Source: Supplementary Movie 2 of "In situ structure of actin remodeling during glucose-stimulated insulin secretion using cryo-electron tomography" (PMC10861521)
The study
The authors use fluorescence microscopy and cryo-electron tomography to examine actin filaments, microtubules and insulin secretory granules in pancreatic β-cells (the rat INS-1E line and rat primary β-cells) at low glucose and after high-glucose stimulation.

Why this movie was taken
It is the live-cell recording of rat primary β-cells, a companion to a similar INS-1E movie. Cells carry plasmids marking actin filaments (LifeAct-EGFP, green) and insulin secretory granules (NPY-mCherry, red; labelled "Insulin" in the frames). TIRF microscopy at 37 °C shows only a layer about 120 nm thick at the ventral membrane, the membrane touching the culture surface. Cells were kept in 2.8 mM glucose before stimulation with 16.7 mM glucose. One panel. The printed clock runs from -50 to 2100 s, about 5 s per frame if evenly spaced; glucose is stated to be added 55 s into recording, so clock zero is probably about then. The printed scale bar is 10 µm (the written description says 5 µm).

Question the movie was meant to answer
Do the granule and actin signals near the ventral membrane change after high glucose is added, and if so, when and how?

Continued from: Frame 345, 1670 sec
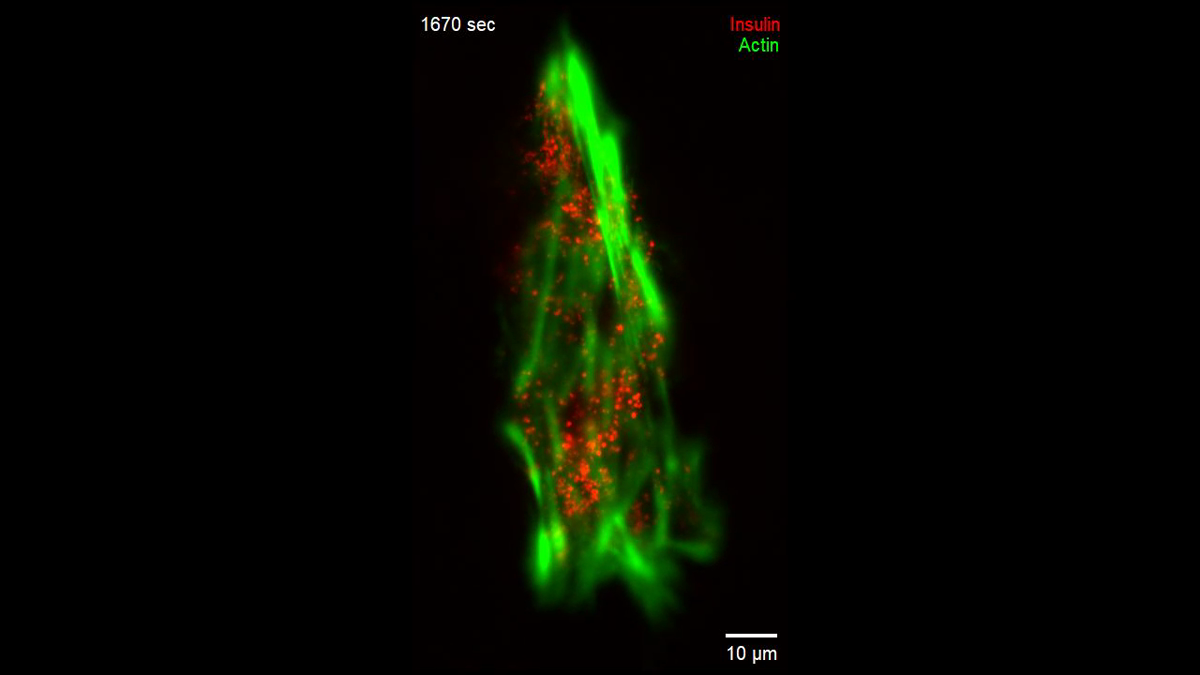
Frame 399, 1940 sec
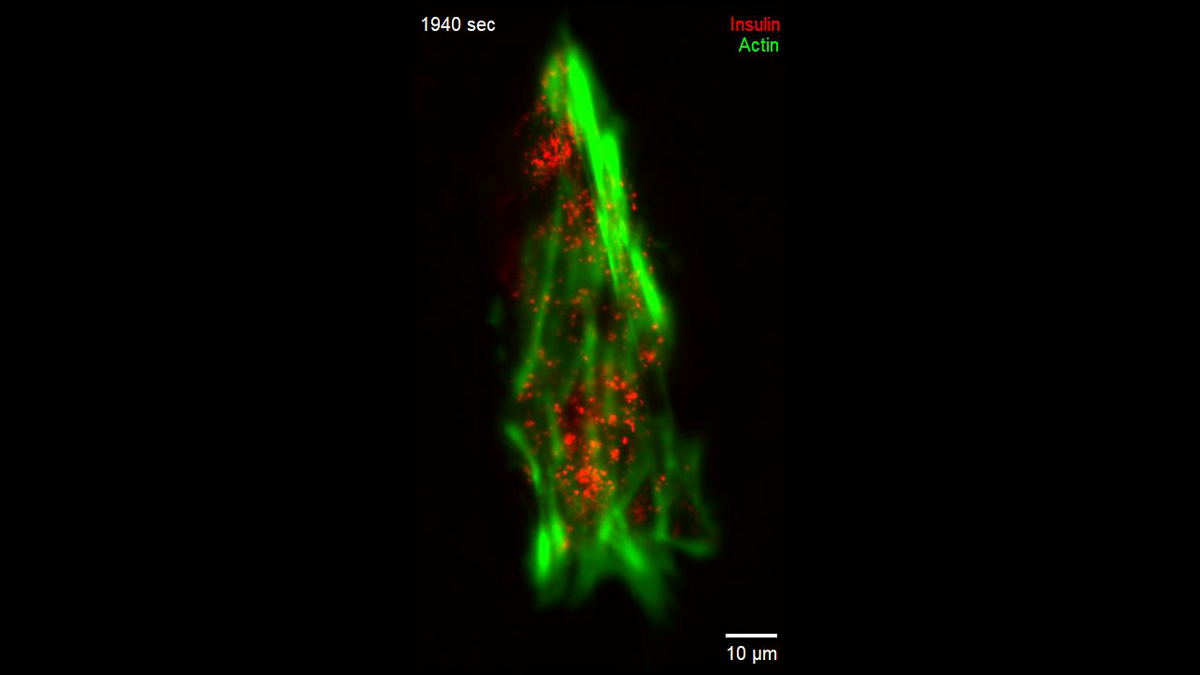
The β-cell keeps moving granules between the same few gathering sites half an hour into high glucose, and its basal pool ends sparser while its tip stays loaded. The mid-cell NPY-mCherry group draws into a tight knot by 1715 s and reopens into a string by 1760 s. It regroups loosely around 1850 s, then spreads again, while the basal clump shrinks to a compact core by 1940 s. Condensing and reopening within about 45 s is faster than most earlier regrouping and suits short motor-driven moves with weak tethering. The gaps could also reflect fusion, withdrawal or some bleaching. The larger bright spots are probably several unresolved granules.

The upper patch condenses from about 1805 s, separating from a thinning group beneath it. Around the small tip bundle NPY-mCherry climbs to a high by about 1800 s and then holds near it, so the cell is not losing granules evenly. Total signal, level until about 1800 s, dips again by 1940 s.

LifeAct now fades clearly in the upper limb of the lower-left bundle and in the V-shaped basal bundle, while the large margin-side bundle is unchanged, so the basal half is dismantling or releasing some of its fibres as its edge draws in. A faint actin patch becomes clearer just outside the left margin from about 1760 s, perhaps a small protrusion touching down, with no granules following it.

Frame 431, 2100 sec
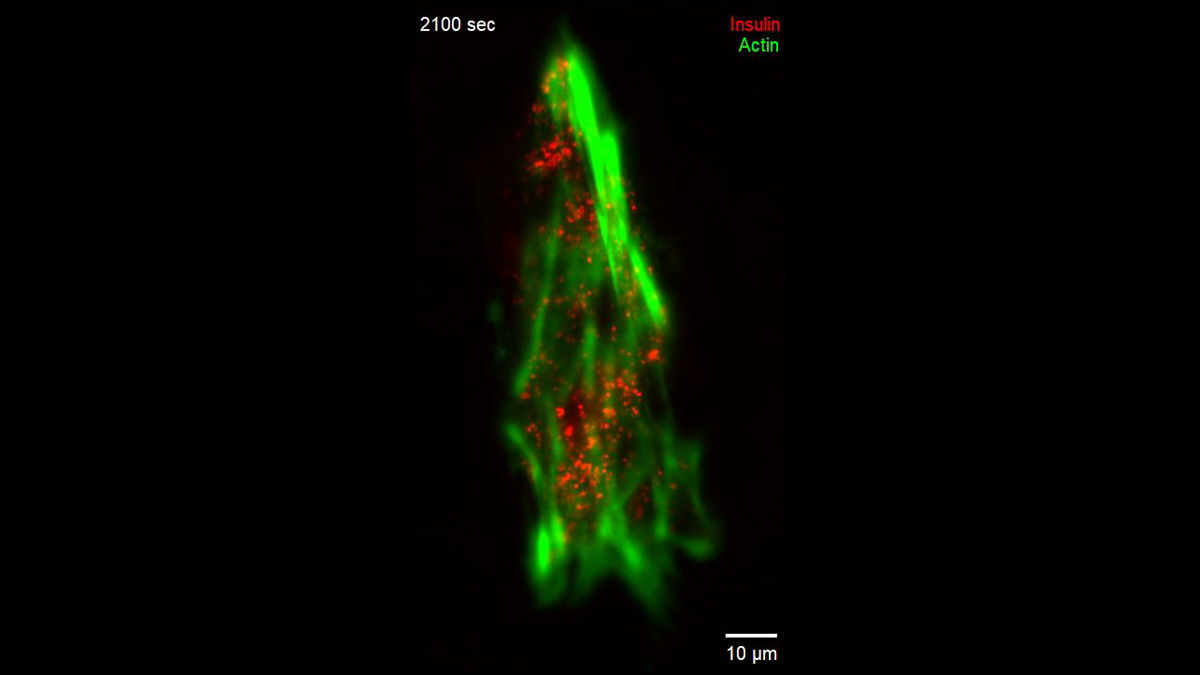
The β-cell ends the recording still reshuffling its ventral granules: recruitment is confined to its tip while the rest of the pool thins a little more, with total NPY-mCherry down about 5% since 1940 s. The compact basal clump opens within about a minute into a broader group of separate granules, so its shrinkage by 1940 s partly reflected packing rather than loss. Meanwhile the lower part of the diagonal string empties by about 1995 s and granules crowd toward its mid-cell end; short motor-driven moves probably explain this, though fusion or withdrawal could contribute. The upper patch becomes smaller as granules remain abundant along the tip bundle, so some may have moved tipward.

The large margin-side bundle is unchanged, but the small tip bundle, the V-shaped basal bundle and the lower-left bundle's upper limb all fade further. Across the 35 minutes the ventral NPY-mCherry signal falls by about a third, in steps with a plateau from about 1250 to 1800 s, and the actin-covered area shrinks by about 14%, mostly at the base and right lobe. The basal bundle ends finish about 4–5 µm (printed bar) nearer the cell body. Without a low-glucose control, this cell cannot separate a glucose response from basal movement, retraction or bleaching.

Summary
This β-cell holds insulin granules at its ventral membrane among thick actin bundles. From other work, glucose metabolism closes K-ATP channels, calcium enters and granules fuse, while motors and cortical actin govern resupply. Granules already shuffled before clock zero. Their ventral signal rose about 5% by 45 s, returned to rest by 120–150 s, then fell in steps, mainly after 490 s, to about two-thirds, with a plateau from about 1250 to 1800 s. The dense lower cluster loosened after about a minute; lower granules sat in clumps by 465 s, rejoined by 905 s, split by 1130 s and rebuilt a diagonal string by 1670 s. From about 1015 s granules gathered at the cell's tip, where few had been. Short motor-driven moves with transient tethering are my best explanation, but exchange with deeper cytoplasm would look similar at 5 s spacing, since most granules in other β-cells stay near the membrane under a second (PMC9478610). No single fusion could be identified. The large margin-side bundle held, while the base drew in, its bundle ends sliding about 4–5 µm (printed bar), and several smaller bundles faded.

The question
The movie answers this partly. Granules change in arrangement (−50, 465, 905, 1670 s) and in amount: a small, brief early rise, then a net loss of about a third, with local gain only at the tip. The early rise starts with a sideways jump of the specimen at clock zero, so it may be partly mechanical; it does not recur in the companion INS-1E movie. Secretion, withdrawal and bleaching could each contribute to the loss, but its plateau and the tip's gain argue against bleaching alone. LifeAct changes in three ways. A diffuse haze in the upper body brightens briefly to about 100 s, then more lastingly after 465 and 1000 s. Edge sheets retract, the right lobe losing about two-fifths of its area. Late in the recording the small tip bundle, the V-shaped basal bundle and part of the lower-left bundle fade. Large bundles persist, in line with INS-1 work finding no gross actin rearrangement but more microtubule-based granule motion after glucose (PMC4195697). Glucose cannot be named as the cause: this is one cell with a short baseline and no low-glucose control, and single cortical filaments are unresolved.

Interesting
Granules fill the cell's tip from about 1015 s, and NPY-mCherry around its small bundle rises about sixfold by the end (905, 1400, 2100 s). That bundle's LifeAct fades only after about 1250 s, so granule arrival comes first. The change and order are secure. Its meaning is a guess: a secretion site near an adhesion (PMC10250740), or granules accumulating at microtubule ends. Labelled microtubules and an adhesion marker, with a fusion reporter, would test it.

Granules return to the same route beside the actin-poor gap (905, 1670 s). This could mark a persistent microtubule track or tethering zone; the recurrence is fairly secure, the cause a guess. Faster imaging with labelled microtubules, then nocodazole, would test it.

The right lamella and basal sheet withdraw while the basal bundle ends slide inward and the lower-left bundle's basal end stays bright (−50 versus 1670–2100 s), suggesting a shift from protrusive to contractile actin. The change is clear; its link to glucose is uncertain. Low-glucose controls, phospho-myosin staining and Arp2/3 or ROCK inhibition would test it.

